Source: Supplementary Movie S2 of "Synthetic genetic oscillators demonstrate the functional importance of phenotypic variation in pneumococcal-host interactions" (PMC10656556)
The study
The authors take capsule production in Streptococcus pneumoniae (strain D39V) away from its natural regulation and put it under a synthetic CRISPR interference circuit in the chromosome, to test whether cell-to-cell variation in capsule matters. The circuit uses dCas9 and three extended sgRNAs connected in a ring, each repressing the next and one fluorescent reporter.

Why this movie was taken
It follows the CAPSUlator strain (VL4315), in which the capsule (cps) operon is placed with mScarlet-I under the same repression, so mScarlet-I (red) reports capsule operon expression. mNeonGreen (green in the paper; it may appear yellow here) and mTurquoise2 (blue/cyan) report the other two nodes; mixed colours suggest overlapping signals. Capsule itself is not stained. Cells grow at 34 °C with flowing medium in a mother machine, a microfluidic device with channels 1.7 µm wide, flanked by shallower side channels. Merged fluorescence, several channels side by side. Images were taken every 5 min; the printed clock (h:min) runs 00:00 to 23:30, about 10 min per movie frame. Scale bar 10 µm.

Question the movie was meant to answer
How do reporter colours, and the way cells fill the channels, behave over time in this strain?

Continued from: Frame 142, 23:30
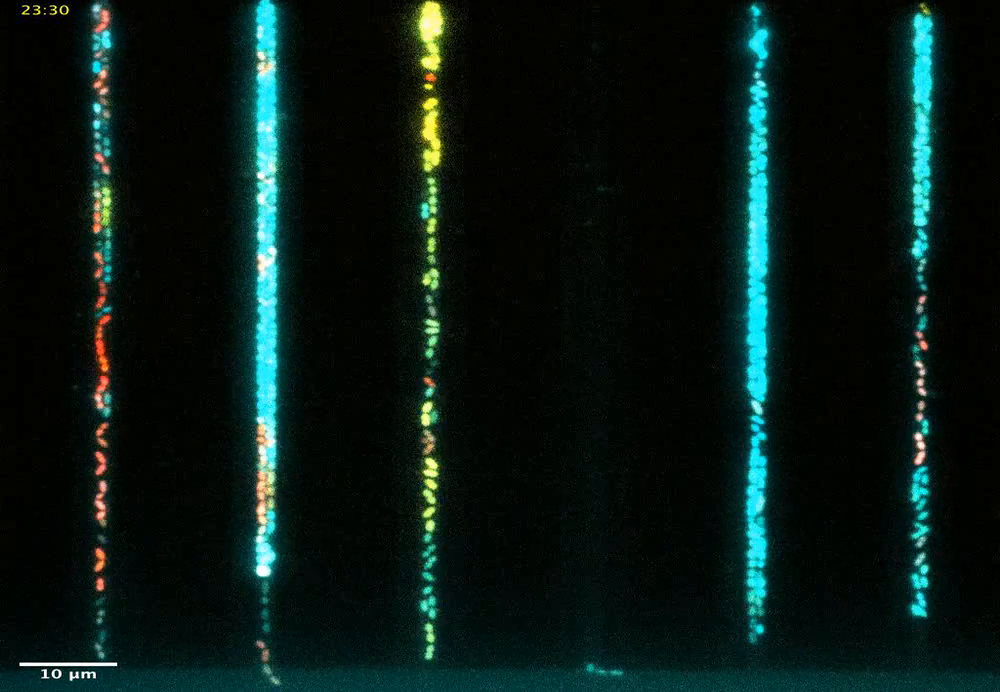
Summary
In these pneumococci, three sgRNAs guide dCas9 to repress one another in a ring, so expression passes from node to node. Lineages moved from mTurquoise2 to mScarlet-I (cps expressed) to mNeonGreen and back to mTurquoise2. Founders began out of phase at 00:00, and by 03:00 several lineages were stepping in this order. In the rightmost channel, some outer descendants of the mScarlet-I-rich founder regained mScarlet-I about 08:00, but they were expelled by 09:20; the deep cells were mScarlet-I-richest about 01:20 and again about 12:10. In the third channel's deep end, mScarlet-I peaked about 09:10 and 18:40. A cycle therefore takes about 9.5–12 h in these lineages and longer in the second channel, where the main mTurquoise2 peaks lie some 18 h apart. A similar CRISPRi ring in other bacteria had a 10–12 h period (PMC7265303). No single cell was tracked. Mixed cells mark transitions, because reporters persist until diluted. Some channels drifted nearly into step (third channel, 11:10–15:30), while the first stayed mixed. Outflow and pressure release repeatedly removed, packed or loosened cells within 10 minutes, faster than growth or switching.

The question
The movie answers much of this. It shows repeated, ordered but imperfectly synchronised reporter changes over 23.5 h, and packing changes with phase. About 17% of strongly mScarlet-I cells lie beside another cell, against about 28% of mNeonGreen-rich, 70% of mixed mNeonGreen/mTurquoise2 and 73% of mTurquoise2-rich cells. Contrasts within one channel (15:30 and 19:50, third channel) fit capsule acting as a spacer that is diluted after cps shuts down. The companion movie of the CRISPRlator strain, where the same kind of ring runs without being reported to drive cps, supports this: only about 2% of its cells lie side by side in any phase, against 55% here, although one of its channels does crowd. Cause is still inferred, because capsule is unstained and exceptions exist. mScarlet-I cells were pressed two abreast in the oldest group until 15:20, and second-channel mScarlet-I cells lie beside an mTurquoise2 row at 23:30.

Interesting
First, packing lags the reporter in both directions. mNeonGreen cells stay mostly single file before doubling, and about 59% of mixed mTurquoise2/mScarlet-I cells are still two abreast. Inherited capsule and slow rebuilding could explain this, since new capsule is made at the division septum (PMC10233549); I am moderately sure. Live capsule staining, with single-cell tracking and inducible cps shutoff, would test it.

Second, swollen, bright cells coincided with crowding behind them (rightmost lineage until 17:50; second channel, 19:20 and 23:30). The short lineage is clearest: one such cell held its place at 11:10 while the cells behind it stretched about 14 µm deeper, and the deep cells loosened within 10 minutes of its being gone at 13:00. These may be division-defective or dying cells that block outflow. The blocking is fairly clear, their identity is not. Membrane, septum and viability dyes could show what they are, and measuring outflow before and after their release would test blockage.

Third, adjacent rows can hold different phases, as at 23:30, although their cells share medium and position. Separate chains may inherit circuit state while drifting apart. I am moderately sure of the pattern, less of its cause. Tracking pedigrees and comparing phase correlation between sisters and unrelated neighbours would test it.

